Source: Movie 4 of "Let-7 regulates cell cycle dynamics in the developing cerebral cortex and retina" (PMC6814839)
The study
The authors ask how the microRNA let-7 relates to the cell cycle of neural progenitors, using mouse embryonic tissue, cortical progenitor cultures and HER10 cells, an immortalised human embryonic retinoblast line.

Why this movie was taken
It belongs to a set of live recordings made to time cell cycle phases in control cells and in cells with let-7 raised or lowered. Here, HER10 cells stably carrying the FUCCI reporter were transfected with a let-7 antagomiR, which inhibits let-7. Cdt1-RFP (red) reports G1; Geminin-GFP (green) reports S/G2/M; cells with both look yellow. SiR-DNA (white/grey) stains DNA. There is no transfection marker, so transfected and untransfected cells cannot be told apart. Arrows added by the authors mark the cell being followed. Single panel, spinning disk confocal, one frame every 7 min; the printed clock (hr:min) runs from 00:00 to 15:10. Scale not stated.

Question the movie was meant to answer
How do the reporter colours of the marked cell change over time, and how long does each phase last when let-7 is inhibited?

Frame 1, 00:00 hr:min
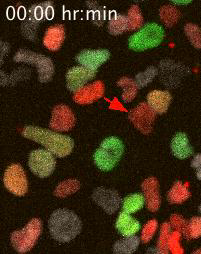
HER10 retinoblasts are immortalised and cycle without synchrony, and the FUCCI reporter reads each cell's position through regulated protein destruction. From other work, SCF-Skp2 removes the Cdt1 fragment once S phase begins, whereas APC/C removes the Geminin fragment from late mitosis through G1. Cdt1-RFP therefore builds up during G1, overlaps with rising Geminin-GFP around the G1/S transition, and then gives way to Geminin until division. let-7 is known in other cells to repress cell cycle drivers such as cyclin D and CDK6, so the antagomiR might relieve a brake on this sequence. This recording tests how long each phase lasts, although any given cell may not have taken up the antagomiR.

The marked cell is in G1: its nucleus carries moderate Cdt1-RFP and no evident Geminin-GFP. Its time since division is unknown, so this G1 can be timed only from here onward. Around it, the population spans the cycle, with Cdt1-only nuclei, Geminin-only nuclei in S/G2, and double-positive nuclei probably near S-phase entry, including one touching the marked cell. Nuclei showing only SiR-DNA may be newly divided cells that have not yet accumulated Cdt1, or cells expressing little reporter. Most nuclei have the smooth, diffuse chromatin of interphase.

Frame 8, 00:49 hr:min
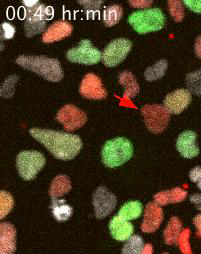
The marked cell stays in G1: its nucleus keeps a similar level of Cdt1-RFP with no evident Geminin-GFP, so SCF-Skp2 has probably not yet begun clearing Cdt1. Its double-positive neighbour is moving on, losing about a third of its Cdt1 within 49 minutes while Geminin stays nearly level; the teardrop nucleus to the left does the same. This fits destruction of Cdt1 in early S phase, before Geminin has risen much. SiR-DNA also brightens in all nuclei during the first half hour, so paler hues alone are not a reporter change.

Two reporter-negative cells are in mitosis. Near the upper left corner, one holds a compact chromosome plate from at least 00:28 to 00:35; by 00:42 it has split into two masses, which move apart by 00:49, so APC/C has released sister chromatids there. Below the marked cell, a large reporter-negative nucleus enters mitosis: its SiR-DNA grows coarser by 00:35, resolves into condensed threads at 00:42, and by 00:49 is a compact, partly ring-like mass, probably prometaphase. Death by chromatin collapse is less likely after such threads, but only chromosome separation would settle it. These cells passed G2 without visible Geminin, so at least some SiR-DNA-only nuclei express little reporter and cannot be phased by colour.

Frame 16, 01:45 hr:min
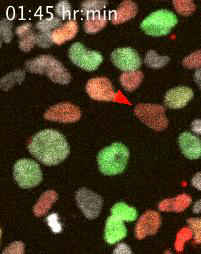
The dividing cell below the marked cell is now clearly mitotic, which settles the earlier doubt about chromatin collapse. At 00:56 most of its chromosomes have gathered into a plate, with stragglers on both sides. By about 01:10 nearly all have joined, as expected when kinetochores attach to both spindle poles. The plate then persists to 01:45 without separating. In many human lines metaphase takes roughly 20-30 minutes, so the spindle checkpoint may still be holding back APC/C, perhaps over a few poorly attached chromosomes. SiR-DNA or light exposure could also slow it, and let-7 inhibition cannot be inferred from one cell.

The marked cell remains in G1: Cdt1-RFP persists, and its slightly browner hue is too small a change to call Geminin onset. Its neighbour and the double-positive pair to the left keep shifting toward Geminin, consistent with progress into S phase. The larger of that pair also rounds up from a teardrop shape, but its diffuse chromatin argues against mitotic entry.

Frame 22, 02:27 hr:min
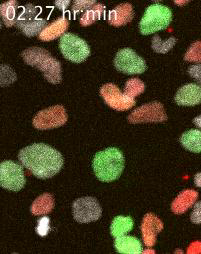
The mitotic cell is still held in metaphase: its chromosomes form one compact SiR-DNA plate that swings more upright but never splits, about 75 minutes after alignment looked nearly complete. This strengthens the case for a spindle checkpoint delay, with APC/C still unable to trigger sister separation. Whether unattached kinetochores, SiR-DNA or light exposure is responsible cannot be told here.

The marked cell remains in G1, now observed for nearly two and a half hours. Its nucleus stretches into a wedge, but Cdt1-RFP persists without clear Geminin, so the shape change probably reflects crawling or crowding rather than a cycle step. Its former double-positive neighbour has drawn away and become predominantly Geminin-positive, consistent with continued Cdt1 destruction in S phase.

Elsewhere, a Cdt1-rich nucleus bends around a smaller one, while a kidney-shaped Geminin-positive nucleus fills out its notch. Both keep diffuse interphase chromatin, so these are probably mechanical deformations in motile cells, not preparations for division.

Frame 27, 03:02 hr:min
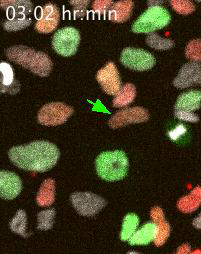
The held metaphase cell finally divides: its plate is intact at 02:34, splits by 02:41, and forms two well-separated masses at 02:48. APC/C has therefore been released, freeing separase to cut cohesin, so the hold was a delay of roughly 90 minutes, not a permanent arrest. By 03:02 both daughter nuclei are decondensing, with irregular outlines but no visible reporter.

At the opposite edge, a Geminin-positive cell enters mitosis. Its chromatin coarsens by 02:41; by 02:48 Geminin has spread dimly through the cell around a horseshoe of chromosomes, showing nuclear envelope breakdown. A plate forms by 03:02, while surviving Geminin suggests APC/C-Cdc20 is not yet destroying it.

At the left edge a third, very different mass comes into view at 02:41: smooth, uniformly intense SiR-DNA with a curved outline, against a paler nucleus. It shows no chromosome arms and no surrounding Geminin. A mitotic figure from a reporter-negative cell and collapsed chromatin of a dying cell both remain possible.

The marked cell still carries Cdt1-RFP, but its hue drifts slightly toward double-positive. The authors' arrow changes at 02:48, probably their call of Geminin onset near G1/S; the signal shift itself is subtle. That gives at least 2 h 40 min of observed G1.

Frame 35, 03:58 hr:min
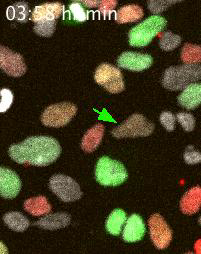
The marked cell now shows a clear G1/S transition, driven mainly by Cdt1 destruction: Cdt1-RFP drops by roughly 40% between 03:02 and 03:58 while Geminin barely rises, leaving a dim mixture. SCF-Skp2 has probably started removing Cdt1 as APC/C-Cdh1 activity ends. This supports the authors' call at 02:48 and shows that the handover takes more than an hour. The double-positive cell to its left follows the same course more slowly.

The Geminin-positive metaphase cell passes its checkpoint. Its plate and diffuse Geminin persist through 03:37; at 03:44 two compact chromatin masses are already well apart and Geminin is gone, so APC/C-Cdc20 has probably destroyed it within one 7-minute step around anaphase. Its plate lasted 35-49 minutes, about half the earlier cell's hold. By 03:51 the daughters are decondensing.

Another Geminin-positive cell enters mitosis near the upper edge: chromatin condenses and Geminin leaks from the nucleus by 03:23, a ring-like prometaphase follows at 03:30, and a plate stands by 03:44. The earlier daughters have smoothed into reporter-negative interphase nuclei.

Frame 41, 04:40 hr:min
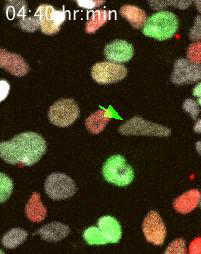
The marked cell is moving deeper into the G1/S handover. Cdt1-RFP halves again, so Geminin slightly outweighs it from about 04:26, although Geminin itself hardly changes. Cdt1 loss therefore drives this step, as expected if SCF-Skp2 is destroying it faster than Geminin accumulates. The handover has now lasted nearly two hours since 02:48 and is still incomplete. Two nearby double-positive cells shift the same way. The marked nucleus also stretches into a long club with diffuse chromatin, probably pulled or squeezed as the cell crawls.

Near the upper edge, the Geminin-positive metaphase cell satisfies its checkpoint. Its plate and surrounding Geminin persist to 04:26; at 04:33 two compact chromatin masses have separated and almost no Geminin is left, and none is visible by 04:40. It spent at least 42 minutes at the plate, and APC/C-Cdc20 has probably cleared Geminin around anaphase, as in the previous Geminin-positive division. The long hold in the first cell therefore looks unusual rather than general, though few divisions have been timed.

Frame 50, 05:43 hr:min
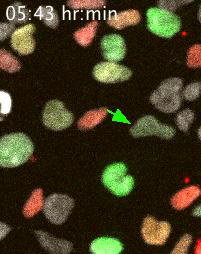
The marked cell is finishing its G1/S handover: Cdt1-RFP falls below a tenth of its starting level by about 05:08, and Geminin, now rising, clearly dominates by about 05:22. It probably entered S phase during the handover, though FUCCI reports protein destruction rather than DNA synthesis itself. Counted from 02:48, the overlap lasted roughly two and a quarter to two and a half hours. Geminin remains dim, as expected early in its accumulation.

Cdt1 loss is unlikely to be bleaching, because the adjacent G1 nucleus and another at lower left keep or slightly raise their Cdt1-RFP. SCF-Skp2, or possibly CRL4-Cdt2 if this FUCCI version responds to it, is therefore acting cell by cell. The double-positive cell beyond that G1 neighbour makes the same switch, more slowly, so the marked cell's course is not unique.

The compact, smooth SiR-DNA mass at the left edge has kept its thick crescent outline since it came into view at 02:41, three hours earlier. It has neither aligned into a plate nor separated, which outlasts even the 90-minute metaphase and makes a dying cell with collapsed chromatin more likely, although a long mitotic arrest cannot be excluded in this cropped view.

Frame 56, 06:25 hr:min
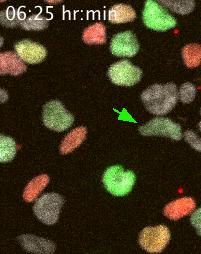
The marked cell has settled into its Geminin-positive phase, most likely early S. Little Cdt1-RFP remains, and the Geminin share rises modestly to 06:25, as expected when APC/C-Cdh1 stays off and new reporter accumulates. The nucleus is still far dimmer than the strongest Geminin-positive nuclei, which may be later in S/G2 or may simply express more reporter. It also smooths from a pinched club into a crescent while its chromatin stays diffuse, so this is probably deformation during movement.

The double-positive cell to its left completes the same switch, its mixed signal becoming Geminin-dominant by about 06:18. Another, pressed against a Geminin-positive neighbour, also loses much of its Cdt1 share. In contrast, the Cdt1-rich double-positive cell near the lower edge hardly changes its reporter balance, even as its notch fills. Cdt1 clearance is therefore still timed cell by cell.

The compact chromatin at the left edge leaves view after 06:11, having stayed condensed for three and a half hours without a visible separation. Its fate stays unresolved, though cell death fits that duration best.

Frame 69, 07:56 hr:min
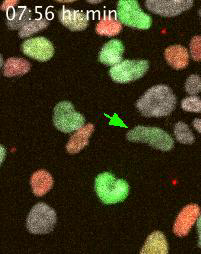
The marked cell is now well into its Geminin-positive phase, about two and a half hours after Geminin came to dominate. Its residual Cdt1 share fades further and Geminin becomes slightly purer, but total signal stays low. This suggests slow net accumulation with APC/C-Cdh1 off, most likely during S phase. Its nucleus goes from crescent to wedge to sausage while its chromatin stays diffuse, so it is probably being deformed by movement, not preparing for mitosis.

More cells approach or pass through G1/S. The elongated Cdt1-positive nucleus left of the marked cell and a rounder one near the right edge gain a Geminin share, mainly after 07:14. The double-positive cell at the lower edge, static before, now shifts toward Geminin, so its Cdt1 clearance was merely later. The lower of two stacked Geminin-positive cells loses most of its remaining Cdt1. The G1 nuclei at lower left and lower right remain Cdt1-rich, again arguing against general bleaching. No mitosis is visible.

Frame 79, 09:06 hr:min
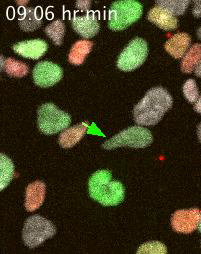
The marked cell is still in its Geminin-positive phase, now about 3 h 45 min after Geminin first dominated. Geminin keeps rising slowly: it has reached about one and a half times its 05:43 level, while Cdt1 stays at background. APC/C-Cdh1 therefore remains off and the cell is probably still in S phase, although FUCCI cannot separate S from G2. Its sausage-shaped nucleus is drawn into a teardrop while the chromatin stays diffuse, consistent with squeezing during migration.

The double-positive cell at upper left completes its switch, losing most of its Cdt1-RFP share by about 08:45–09:06, as expected when S-phase ubiquitin ligases clear Cdt1. The elongated neighbour left of the marked cell and the cell near the right edge gain Geminin more gradually. A G1 nucleus near the upper edge stays strongly Cdt1-positive, again arguing against bleaching.

The two stacked Geminin-positive cells part by 08:10, and between 07:56 and 09:06 the upper one travels more than two nuclear lengths to the left-hand group, showing that HER10 cells remain motile in S/G2. No mitosis is visible.

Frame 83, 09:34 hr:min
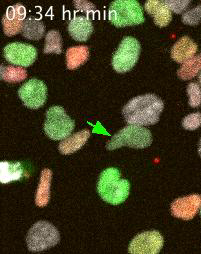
A Geminin-positive cell at the left edge enters mitosis. Its SiR-DNA signal is already bright and grainy at 09:20. By 09:27 the chromatin is strongly condensed and Geminin has spread dimly around it, so the nuclear envelope has broken down within one 7-minute step, probably as CDK1-cyclin B drives condensation and lamina disassembly. The mass is more compact at 09:34, but cropping hides whether a plate has formed. Surviving Geminin suggests that APC/C-Cdc20 is still restrained, as in the earlier Geminin-positive divisions before anaphase.

The marked cell remains in S/G2, now more than four hours after Geminin first dominated. Its reporter balance is steady and its teardrop shortens without condensation, so it shows no sign of mitotic entry. Its elongated neighbour loses a little more Cdt1 share, continuing its slow G1/S handover. The lower-left G1 nucleus narrows into a rod while keeping Cdt1-RFP, probably squeezed during migration. The large SiR-DNA-only nucleus touching the marked cell develops a crease, probably a fold; early condensation cannot be excluded.

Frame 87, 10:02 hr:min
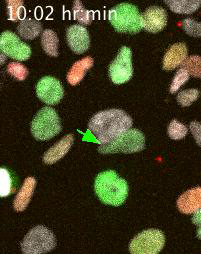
The Geminin-positive cell at the left edge has progressed to metaphase: its irregular chromosome mass tightens into an upright plate by 09:48, about 20 minutes after envelope breakdown became visible. Geminin still surrounds the chromosomes at 10:02 and no separation is seen, so the spindle checkpoint is probably still restraining APC/C-Cdc20, although cropping hides part of the cell.

The marked cell remains in S/G2, with diffuse chromatin roughly 4 h 40 min after Geminin first dominated. Its Geminin is still moderate but nearly twice the 05:43 level, so reporter has been accumulating gradually while APC/C-Cdh1 stays off. The large SiR-DNA-only nucleus slides down until the two outlines overlap, so one cell probably lies partly over the other. That nucleus's crease softens without condensation, which favours a fold over early prophase.

The elongated neighbour and the lower-edge double-positive cell each shift slightly further toward Geminin, continuing their slow Cdt1 clearance. Meanwhile, a G1 nucleus above them stretches from rounded to a waisted rod while keeping its Cdt1-RFP, probably deformed by migration and not by any cell cycle step.

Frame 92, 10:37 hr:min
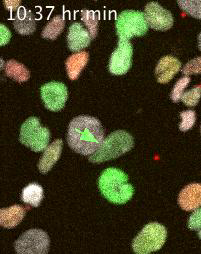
The left-edge cell satisfies its spindle checkpoint and leaves mitosis. Its upright plate and surrounding Geminin persist to 10:16; by 10:23 a smaller compact chromatin mass has moved inward, away from residual Geminin, which is gone from view by 10:30. This is most likely one daughter set after anaphase, with its sister outside the crop. The plate lasted 28-42 minutes, in the same range as the other Geminin-positive divisions or slightly shorter, and APC/C-Cdc20 has probably finished clearing Geminin around anaphase. By 10:37 the daughter's chromatin is rounder, larger and less intense, so decondensation has begun, without clear reporter.

The marked cell remains in S/G2, about 5 h 15 min after Geminin first dominated, with diffuse chromatin; over this half hour its Geminin holds near the level already reached. The SiR-DNA-only nucleus slides off it and rounds up, and its crease disappears without condensation, further favouring a fold over prophase. The double-positive cells at the upper and lower edges shift modestly toward Geminin, continuing Cdt1 clearance.

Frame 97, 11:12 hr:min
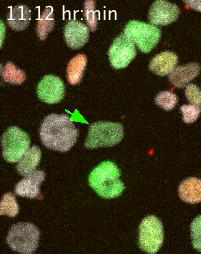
The newborn daughter near the left edge is leaving mitosis for early G1. Its bright, compact chromatin loosens most sharply within the first 7 minutes, then keeps fading and spreading into an irregular nucleus that draws out toward its neighbour by 11:12. Falling CDK1 activity and phosphatase action probably drive this decondensation and envelope reassembly. Neither reporter is yet clear in the nucleus: Geminin has not returned, consistent with APC/C-Cdh1 activity, and Cdt1-RFP needs time to accumulate.

The elongated double-positive cell above it loses much of its remaining Cdt1 share and becomes Geminin-dominant, so its slow G1/S handover is nearly complete. The cell at the upper edge makes a similar switch, while the cell at lower right keeps most of its Cdt1 but has slowly gained Geminin.

The marked cell remains in S/G2, about 5 h 50 min after Geminin first dominated. Its Geminin has roughly doubled since 05:43 by slow accumulation, and its nucleus shortens without condensing, so mitosis does not look imminent. The SiR-DNA-only nucleus separates from it, still in interphase.

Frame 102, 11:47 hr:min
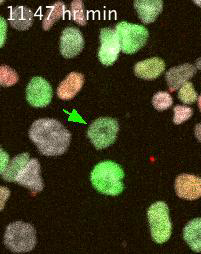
The marked cell remains in S/G2, about 6 h 25 min after Geminin first dominated. Its nucleus draws in its teardrop tip and becomes compact and rounded by 11:47, with Geminin confined to it and no condensed threads, so the envelope is intact. Rounding could precede mitosis, but relaxation after migration is as likely. Its slightly brighter signal may simply reflect compaction.

The newborn daughter near the left edge stays reporter-negative about 80 minutes after separation. Its nucleus pulls out a tail by 11:26, then broadens into a triangle overlapping its Geminin-positive neighbour, so the cell is probably already crawling in early G1 before Cdt1-RFP has built up.

In the upper Geminin-positive group, the left nucleus divides into a dim upper and a bright lower region. Two nuclei sliding over one another explain this better than condensation. The large SiR-DNA-only nucleus looks slightly more mottled at 11:47, too little to call prophase.

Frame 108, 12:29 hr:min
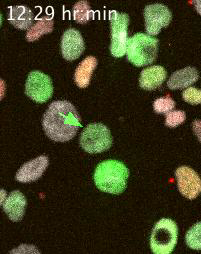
An S/G2 nucleus near the lower edge becomes ring-shaped without entering mitosis. By 11:54 a round void lacking both Geminin and SiR-DNA has opened in it, and the void persists to 12:29. Geminin stays inside a sharp nuclear border and the chromatin does not condense, so this is not a prometaphase ring. Most likely a vacuole or other cytoplasmic body is displacing the nucleus, though a swollen nucleolus is possible. One upper Geminin-positive nucleus also develops a dim, patchy indentation, without Geminin spreading into its cytoplasm.

The marked cell remains in S/G2, about 7 h after Geminin first dominated. A brief crease at 12:15 smooths out without condensation, so its earlier rounding has not led to mitosis.

The newborn daughter slides clear of its Geminin-positive neighbour and narrows into a spindle, still without clear reporter two hours after separation. The large SiR-DNA-only nucleus stays diffuse, so its mottling was not prophase.

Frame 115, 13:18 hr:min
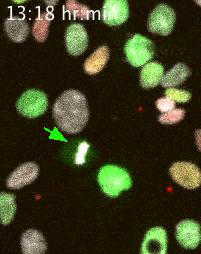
The marked cell enters mitosis, ending its S/G2. Its nucleus is still smooth at 12:36; at 12:43 it turns angular, its Geminin drops and a faint trace appears outside it; by 12:50 it is a cluster of condensed chromosome arms with Geminin spread faintly through the cell. Envelope breakdown therefore begins by about 12:43, probably driven by CDK1-cyclin B. Most chromosomes have reached a plate by 13:04, with stragglers on both sides; by 13:11 these have joined, and the plate only tilts by 13:18. Persisting Geminin suggests the checkpoint still restrains APC/C-Cdc20.

Geminin-dominant S/G2 thus lasted nearly 7 h 30 min, or about 10 h counting from the 02:48 arrow change. The cell divides with far less Geminin than its brightest neighbours, so reporter level differs between cells and does not by itself rank them within S/G2.

The double-positive cell at the right edge shifts toward Geminin, continuing Cdt1 clearance. The ring-shaped nucleus keeps its void without condensing.

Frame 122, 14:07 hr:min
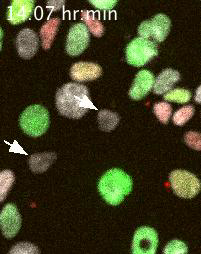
The marked cell satisfies its spindle checkpoint and divides, starting a new G1 in two daughters. Its plate splits by 13:25, at most about 20 minutes after it formed and roughly 40 minutes after envelope breakdown began. Geminin still lies between the separating chromosomes, so separase has cut cohesin before the reporter is fully destroyed. By 13:32 Geminin is gone, placing the end of its clearance in late anaphase or telophase, probably as APC/C-Cdh1 joins Cdc20. The chromosomes are then compact rings, as expected when arms gather around each spindle pole.

By 13:46 both daughters have decondensed into small, dim nuclei, which move apart and change shape. Neither shows Cdt1-RFP by 14:07, so early G1 is reporter-negative here. The cell born at the left edge at 10:23 shows how long that can last: its nucleus, reporter-negative for more than two hours, gains weak but definite Cdt1-RFP by 13:32-14:00, a little over three hours after its division. From the 02:48 arrow change to anaphase took about 10 h 35 min in the marked cell.

The double-positive cell above shifts further toward Geminin. An upper-right Geminin-positive nucleus becomes two-lobed without condensing, so deformation or overlapping nuclei is likelier than division.

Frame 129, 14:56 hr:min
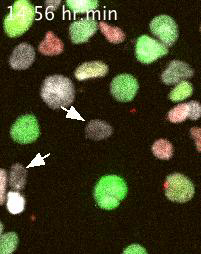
Both marked daughters remain in early G1 about 90 minutes after anaphase. They change shape while staying dim, with no Geminin and no convincing Cdt1-RFP, so APC/C-Cdh1 is probably active while Cdt1 has yet to accumulate. Their G1 length will probably lie beyond this recording. A very bright, compact SiR-DNA mass appears beside the lower daughter by 14:42 and lies beyond it by 14:56. The daughter's nucleus persists alongside, so the mass belongs to another cell, possibly a dying one with collapsed chromatin or a mitotic one.

At the lower edge, a Geminin-positive cell enters mitosis: by 14:21 its chromatin is condensed and Geminin has spread around it, showing envelope breakdown; it leaves view before anaphase.

The double-positive cells near the upper daughter and at the right edge keep shifting toward Geminin. The two-lobed nucleus becomes a single outline without condensation, further weighing against division. A Geminin-positive nucleus below it rounds up, but its chromatin stays diffuse, so it has not entered mitosis.

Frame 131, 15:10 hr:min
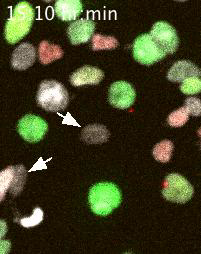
Both marked daughters end the recording in early G1, still without Geminin or convincing Cdt1-RFP about 1 h 45 min after anaphase. APC/C-Cdh1 is probably keeping Geminin low while Cdt1 has yet to accumulate. The lower daughter now overlaps a Cdt1-positive neighbour, whose signal should not be taken for its own. The new G1 therefore cannot be timed, and this one cell, of unknown antagomiR uptake, cannot by itself show what let-7 inhibition does.

The large SiR-DNA-only nucleus is probably starting prophase: its chromatin brightens and gathers into coarse central clumps by 15:10 while its outline shrinks slightly. A fold or overlap remains possible, since its earlier mottling faded and no chromosome threads are resolved.

The compact SiR-DNA mass moves away from the lower daughter, elongates, then bends into a smooth crescent with faint material trailing beside it. This now favours a dying cell with collapsed chromatin, though a distorted mitotic figure cannot be excluded.

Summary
FUCCI follows cell cycle progress through timed protein destruction. Cdt1-RFP accumulates in G1 and is lost around S-phase entry, while Geminin-GFP rises once APC/C-Cdh1 is off and falls when APC/C is active again at mitotic exit. These HER10 cells cycled asynchronously while crawling and deforming their nuclei.

The marked cell was in G1 from 00:00. Its Cdt1 began a steep fall around the authors' arrow change at 02:48, halved by about 03:50 and was under a tenth by about 05:08, with little change in Geminin until then. Geminin dominated clearly by about 05:22, then slowly doubled to 12:29. The nuclear envelope began to break down by about 12:43. All chromosomes had joined the plate by 13:11 and separated by 13:25, and Geminin was gone by 13:32. Both daughters remained in early G1, without Geminin or convincing Cdt1, to 15:10.

Neighbours crossed G1/S at their own times while other G1 nuclei kept Cdt1, so regulated destruction explains the switch better than bleaching. Three Geminin-positive neighbours also lost Geminin around anaphase. One of their daughters, born at 10:23, showed weak Cdt1 only about three hours later.

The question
The marked cell goes from Cdt1-RFP to double-positive, to Geminin-GFP, to neither reporter (frames 00:00, 03:58, 09:06 and 11:47, 15:10). Observed G1 is at least 2 h 40 min, because its start is missing. The overlap lasts about 2.25-2.5 h and Geminin-dominant S/G2 nearly 7 h 30 min, with a subjective boundary between them. From the arrow change to envelope breakdown is about 10 h, and from breakdown to anaphase about 40 min. The daughters' G1 is unfinished.

The movie answers the colour sequence clearly but the timing only partly: G1 is incomplete and S cannot be separated from G2. In two other HER10 recordings of the set (Movies 3 and 5), the followed cell took about 16 h and over 20 h from arrow change to metaphase, against about 10 h here. Their conditions are not identified here, each follows one lineage, and antagomiR uptake is unknown, so this cannot be credited to let-7 inhibition.

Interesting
First, a strongly Geminin-positive, often notched nucleus below the marked cell stays undivided throughout, about 15 h, while its Geminin and outline grow somewhat. It could be delayed in G2 or be polyploid; SiR-DNA can itself induce DNA damage responses and G2 arrest in human cells (PMC5962532). The lack of division is certain, the cause is not. γH2AX staining, DNA content and recordings without SiR-DNA would test this.

Second, one reporter-negative cell held its metaphase plate for roughly 90 minutes (about 01:10 to 02:34-02:41), against at most about 20 minutes in the marked cell and about 30-55 in three Geminin-positive others. In other human lines SiR-DNA left chromosome alignment on time (PMC10509460), so the stain alone may not explain it. The delay is clear; a spindle checkpoint cause is probable. Mad1 imaging at kinetochores, brief Mps1 inhibition and lower light doses would test it.

Third, the speed of Cdt1 loss varied widely: just over 2 h in the marked cell, but more than 6 h of overlap with Geminin in a cell at the lower edge. The followed cell of Movie 3 also stayed mixed for hours. Slow SCF-Skp2 action or high reporter expression could explain this, so the overlap may not mark S-phase entry precisely. The difference is fairly certain; its cause is not. PCNA foci or EdU pulses, with Skp2 depletion, would help.

